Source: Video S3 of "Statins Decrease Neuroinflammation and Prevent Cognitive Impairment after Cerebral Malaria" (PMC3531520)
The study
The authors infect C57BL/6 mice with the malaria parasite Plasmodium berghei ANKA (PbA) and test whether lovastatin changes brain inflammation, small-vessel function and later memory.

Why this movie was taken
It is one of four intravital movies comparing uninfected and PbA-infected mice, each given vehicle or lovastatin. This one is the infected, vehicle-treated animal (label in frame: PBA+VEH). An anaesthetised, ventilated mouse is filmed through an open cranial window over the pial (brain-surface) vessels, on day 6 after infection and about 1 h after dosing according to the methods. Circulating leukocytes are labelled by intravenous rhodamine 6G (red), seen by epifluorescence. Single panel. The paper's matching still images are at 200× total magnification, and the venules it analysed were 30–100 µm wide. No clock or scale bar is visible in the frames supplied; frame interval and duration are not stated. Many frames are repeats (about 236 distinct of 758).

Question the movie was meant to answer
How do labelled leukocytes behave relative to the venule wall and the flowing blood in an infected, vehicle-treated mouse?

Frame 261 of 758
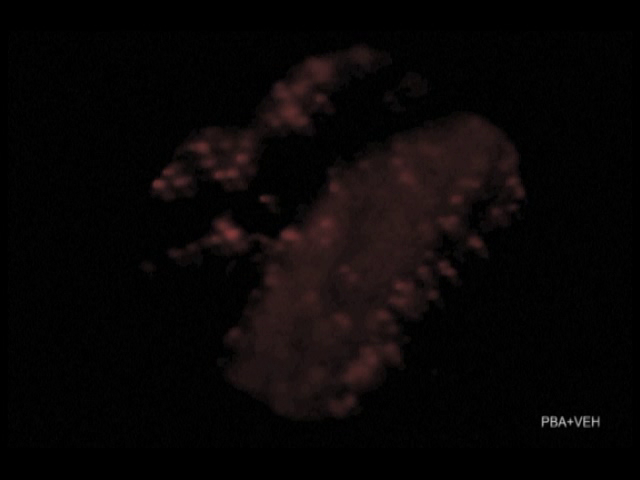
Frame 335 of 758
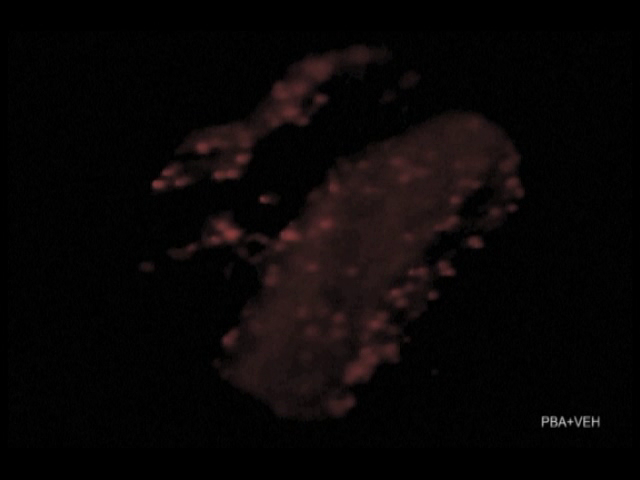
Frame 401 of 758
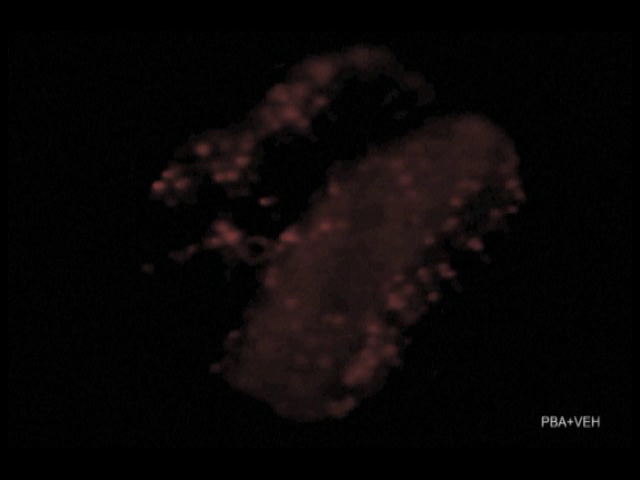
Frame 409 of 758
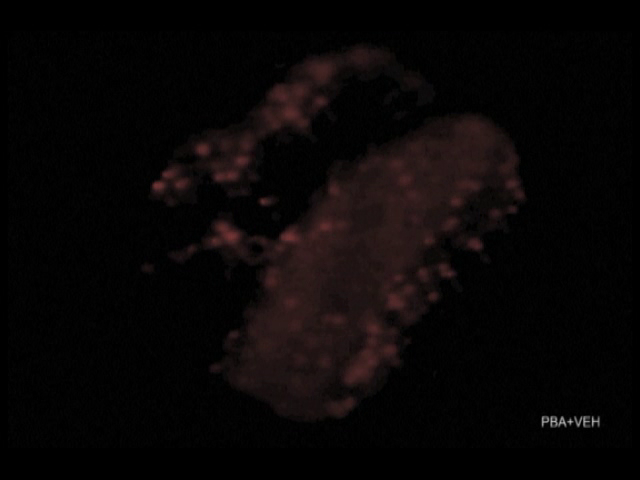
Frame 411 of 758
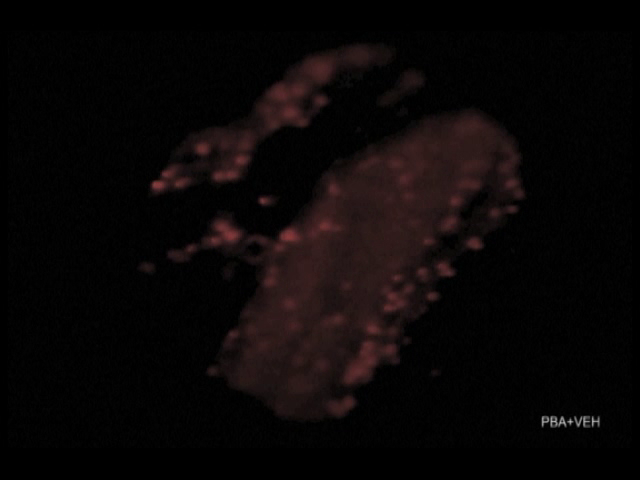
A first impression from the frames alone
Two successive rollers seem to follow the same track and hurry over the same stretch of wall. Seen: one faint leukocyte leaves the lumen-facing side of the held partner at about 260-281 and creeps downstream. It jumps between about 346 and 368, then slows through 411-454. A second leaves the same spot at about 454-476 and passes close to the first cell's positions at 476-519. A cell probably the same one appears past a similar stretch at 541, then slows again. Two passes about 200 frames apart, each fast over a similar part of the wall, suggest that pace is partly set by place: a patch of endothelium with few adhesion molecules, or a local rise in shear, between stickier regions. This offers another reading of the earlier notes, which attributed the first burst to flow or uneven recording and the second to release and recapture. Other rollers also hurried in the first burst, so a shared cause remains possible. The second cell's identity across the jump is uncertain.

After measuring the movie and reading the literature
Two rolling white cells skip at one spot
In one inflamed brain venule, 2 of 2 white blood cells rolling along the same line each jumped ahead from almost the same point. Two cells are too few to show that the wall there is special, and sudden jumps are normal for rolling cells.

The claim that place sets the pace cannot be decided here: the vessel-wide test was null, and only two cells used this lane. Staining for adhesion molecules and flow measurements do not exist for this segment.

In this infected mouse many leukocytes roll slowly along the wall of a wide pial venule. I rebuilt the movie as about 94 real pictures, since new images come every eight file frames, registered them and tracked the cells.

The core observation holds for 2 of 2 cells in the lane. From just past the held cell to the take-off their paths differ sideways by about 1 px, with cells 8-13 px wide. Each creeps at about 3 px per picture to about (311,269) and next appears 20 px (cell 1) or 39 px (cell 2) downstream. Each then creeps again. Two details were wrong: neither cell started at the held cell, and the fast stretches only half coincide, because cell 1 crept over wall that cell 2 skipped.

The jumps were not a recording gap: most other linked rollers took ordinary steps. Other apparent jumps occur elsewhere in the vessel.

Comparing different rollers crossing the same wall at different times gives no detectable correlation of pace with place (r=0.03, p=0.21); a planted moderate effect was found, a small one only marginally. None of 2 rollers on neighbouring lanes made a comparable jump. Two measurements point the other way. Two of six random take-offs would coincide within 5 px only 3% of the time, although the pair was picked after being seen. And all 3 cells measurable just beyond the take-off level were slower there. Both jumps also follow motion-blurred pictures, but over seven jumps that link is no better than chance (3 of 7, p=0.41).

The best-supported reading is ordinary jerky rolling: a tether or bond fails, the cell slips, and it is caught again. A review describes this motion and the speed-up on tether breakage. Tether failure is inferred; nothing here images it. The source paper, in the passages read and in Figure 4, counts rolling and adherent cells and analyses no tracks. A later study of this disease reports instantaneous rolling speeds, without a position map in the passages read.

The other movies could not test it: the uninfected ones were only sampled by eye, and in the lovastatin movie only two moving cells could be tracked. A one-cell-wide weak patch remains possible, at about 13%.

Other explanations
1. Fixed weak-adhesion patch or local shear rise (0.15). For: 2 of 2 cells in the lane, take-off points 4-5 px apart, 22 pictures apart; 3 of 3 measurable cells slower just downstream. Against: n=2; cell 1 crept over wall that cell 2 skipped; 0 of 2 parallel rollers jumped (inner 3.5, outer 3.7 px/picture over the stretch), so a patch would be about one cell wide; no vessel-wide place effect. The smooth slowing could equally come from vessel geometry, which was not modelled.

2. Breath-linked flow or pressure pulse (0.10). For: both jumps follow motion-blurred pictures (16 of 94 are blurred) and another cell jumped about 15 px at p64-65. Against: tested directly, 3 of 7 jumps touch a blurred picture versus a base rate of 0.32 (p=0.41); steps across blurred pictures are only slightly longer (5.5 versus 4.8 px, p=0.08); most linked rollers did not jump.

3. Identity swap, one cell released and another landing (0.06). For: the gap is not seen. Against: it must happen twice, within one or two pictures, with matching brightness and lane.

4. Missing pictures or codec error as the whole cause (0.04). Against: neighbours step normally. The codec leaves stale blocks in p64, so cell 2's jump may span two pictures.

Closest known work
Nearest: PMC8230032 (opened at passages), review of neutrophil tethers: jerky-tumbling rolling and a sudden velocity rise when a tether breaks. Same: slow rolling broken by sudden jumps. Differs: no repeated place; cell type here unknown. What is left as new is only the shared take-off point, in 2 cells.

PMC4102563 (opened at passages): monocytes rolling in brain venules in the same malaria model; mean speeds 22.9 µm/s (early) and 6.3 µm/s (late), instantaneous-velocity traces in Fig. S5C,D (not viewed). Differs: no map of speed against wall position in the passages read.

PMC3118350 (opened at passages): P-selectin, ICAM-1 and VCAM-1 rise in PbA brains by western blot; no spatial map of these molecules in the passages read.

PMC9827561 (abstract only): patchy ICAM-1 sets transmigration hotspots; concerns crossing, not rolling pace.

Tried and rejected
Recording gap as cause (neighbours step normally). Release from the held cell (both tracked from upstream). Vessel-wide dependence of pace on place (null, planted control). Simultaneous speed-ups (r=0.025, p=0.11). Jumps tied to blurred pictures (3 of 7, p=0.41). Automatic jump list: 12 candidates versus 1-8 (mean 4.4) with time-shifted starts, so about a third may be false. Tracking of the lovastatin movie failed (2 cells). Not run: tracking of uninfected movies, flow speed, adhesion-molecule staining.

